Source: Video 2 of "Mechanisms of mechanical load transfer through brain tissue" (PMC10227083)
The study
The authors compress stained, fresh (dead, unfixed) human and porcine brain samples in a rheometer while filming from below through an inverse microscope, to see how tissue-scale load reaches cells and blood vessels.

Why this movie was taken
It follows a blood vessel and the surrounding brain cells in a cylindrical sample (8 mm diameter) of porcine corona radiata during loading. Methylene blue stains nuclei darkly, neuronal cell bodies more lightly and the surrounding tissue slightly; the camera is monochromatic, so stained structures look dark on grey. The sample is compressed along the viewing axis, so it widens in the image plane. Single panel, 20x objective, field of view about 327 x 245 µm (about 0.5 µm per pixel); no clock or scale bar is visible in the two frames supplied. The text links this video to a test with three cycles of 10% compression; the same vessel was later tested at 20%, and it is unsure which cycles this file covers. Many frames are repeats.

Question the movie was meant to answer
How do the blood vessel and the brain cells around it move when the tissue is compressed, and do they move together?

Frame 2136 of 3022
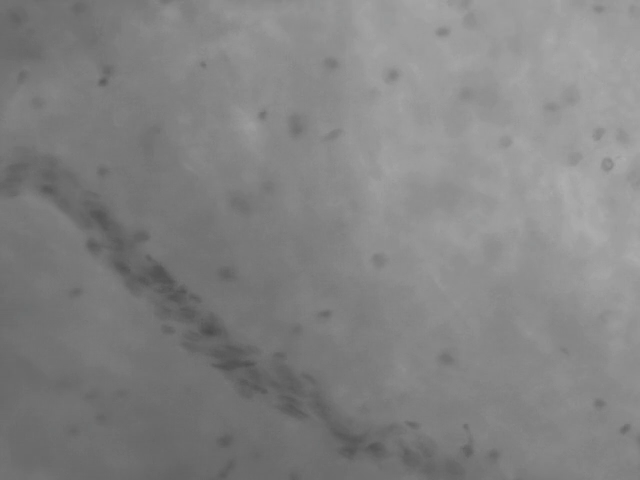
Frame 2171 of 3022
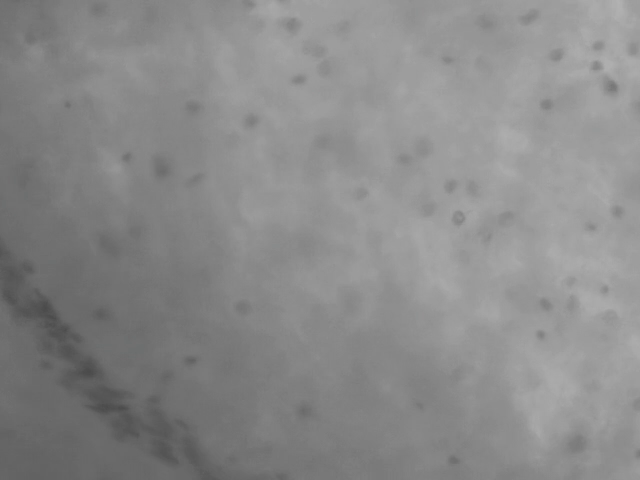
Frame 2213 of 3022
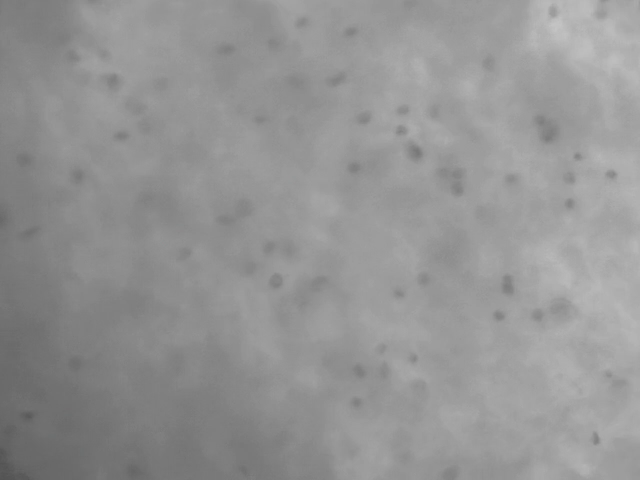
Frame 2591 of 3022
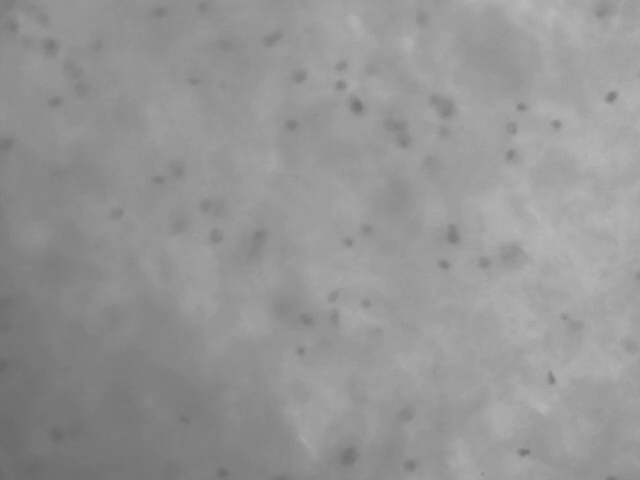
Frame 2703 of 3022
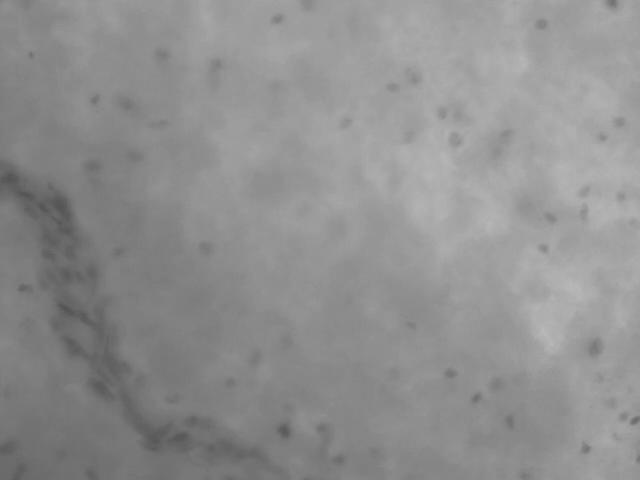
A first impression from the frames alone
Wall nuclei keep roughly their tissue-frame direction while the vessel axis turns, leaving a ladder of oblique bars. In frames 1-1452 most long wall nuclei lie close to the vessel axis. During the large stroke a few bars already lie nearly across the steepened axis near the lower end (frames 2136, 2171). In frames 2648-2990 several dark bars cross the vessel obliquely, with pale windows between them. A pale oval window bordered by nuclei near the narrowing in frames 598-1452 seems to have become a slanted, diamond-like window by frame 2990. The axis has turned by tens of degrees but the bars appear to have turned much less. A vessel rotating like a stiff rod would carry its nuclei with it. This pattern suggests instead that the wall shears internally with the surrounding tissue, cells sliding past one another like cards, so wall cells feel shear even when wall length hardly changes. Vessel twist, flattening, or circumferential mural nuclei coming into focus are alternatives. The supplied background does not explain it.

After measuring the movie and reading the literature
Vessel wall nuclei turn with the bending vessel
In the one blood vessel filmed here, most slanted nuclei in the wall turned nearly as far as the vessel itself when compression bent it, so the ladder of slanted bars at the end is mostly an earlier pattern carried round, with only a small lag left to explain.

The question was whether nuclei in a brain vessel wall keep their direction while the vessel turns, which would mean that wall cells slide past one another like cards. This could be tested in one vessel and one stroke only. No 3D view exists, so shear, twist and flattening of the tube cannot be told apart.

The bars are real and can be followed. The wall just before the large stroke (frame 2029) and after release (2989) matches at 0.84, against at most 0.64 for starts elsewhere along the vessel.

Ten wall nuclei or pieces were then matched singly with rotation left free. Eight gave a usable match and turned 20 to 34 degrees; none of the eight stayed put. One edge nucleus went the other way, with a changed shape, and one match ran to the edge of the search. The axis turned 31 degrees, and 30 to 31 when measured from the outline alone. Holding the bars still while the axis turns fits badly (0.57); rotation with 15% widening and no shear fits as well as a free affine map (0.837 against 0.840).

The upper bar was already about 42 degrees off the axis before the stroke and ended about 47 degrees off. The ladder was largely there from the start and was carried round.

During the stroke the bar patch gave axis +8.7 and bars +10.7 degrees, and the upper wall axis +18.7 and bars +15 to +18. A coarser fit gave bars +4.2 against axis +8.

The method can see shear: imposed shear was recovered to within a few degrees, and tissue beside the bars shears by about 28 degrees.

A small lag does remain. It is 3 to 7 degrees in the main patch, up to 10 degrees for the steepest line in three of seven patches, about 11 degrees for the lower nuclear pair, and about 11 degrees across the upper wall in loading. Its cause is untested.

The source paper reports that this vessel buckled, kept its new shape, and is stiffer than the tissue pushed against it. Its figures plot displacements, not nuclear angles. Helically dispersed muscle nuclei are known in mouse carotid, so oblique wall nuclei need no bending. The only other movie has no comparable turn in its barred segment.

I conclude that large card-like sliding is not supported in this vessel. It turned nearly as a body, in line with the authors' picture of a stiffer vessel.

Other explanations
(a) Nuclei keep their tissue-frame direction through strong wall shear: against, 0 of 8 usable nuclei stayed near 0 deg and the fixed-bar fit is 0.57 against 0.84. About 3%.
(b) Modest wall shear on top of rotation: for, lags of 3-11 deg and about 11 deg in the upper wall under load; against, no gain in the main-patch fit. About 50% as a minor part.
(c) Different nuclei coming into focus: against, pattern match 0.84 and 8 of 10 single matches; for, one edge nucleus does not match, and focus softens in the stroke. About 5% as main cause.
(d) Flattening or twist: for, width x0.85 under load in the bar patch and x1.15 after release; not separable from (b) in 2D. About 35% as a contributor.
(e) Video artefact: a blocky frame at 1982 and repeated frames do not touch the frames compared.

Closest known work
PMC10227083 (source, opened): nearest. Same vessel; reports bending, permanent shape change and a stiff vessel in soft tissue. Left over here: measured nuclear angles, which show ordinary turning with the vessel. PMC4792346 (opened, passages): smooth-muscle nuclei of mouse carotid have wide helical dispersion, so oblique wall nuclei occur without bending; differs in vessel, species and pressure loading. PMC8414815 (not opened): theory of artery buckling. PMC3413812 (not opened): nuclei used to read wall deformation after heating dilatation in pig vessels.

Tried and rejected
Grid-track affine fits: residuals 1.3-3.8 px and points in the halo; they gave a larger lag in the lower wall (axis +8, bar +4.2) than the patch tracking and are reported as counter-evidence. Fixed 2029 template through the stroke: jumped to a false fit, NCC about 0.6. Unloading chain before 2671: NCC below 0.8 as the vessel leaves the field, not used. Blob moments: only 2-5 nuclei per threshold, mean +26 to +36 with sd 10-29, one outlier at +87; replaced by single-nucleus templates, whose positions were seeded by the affine match but whose rotation was free. Registration 2029->61 was poor (0.64) and 2029->1 moderate (0.80). Upper vessel in Video 1 fell to NCC 0.68-0.73, not used.

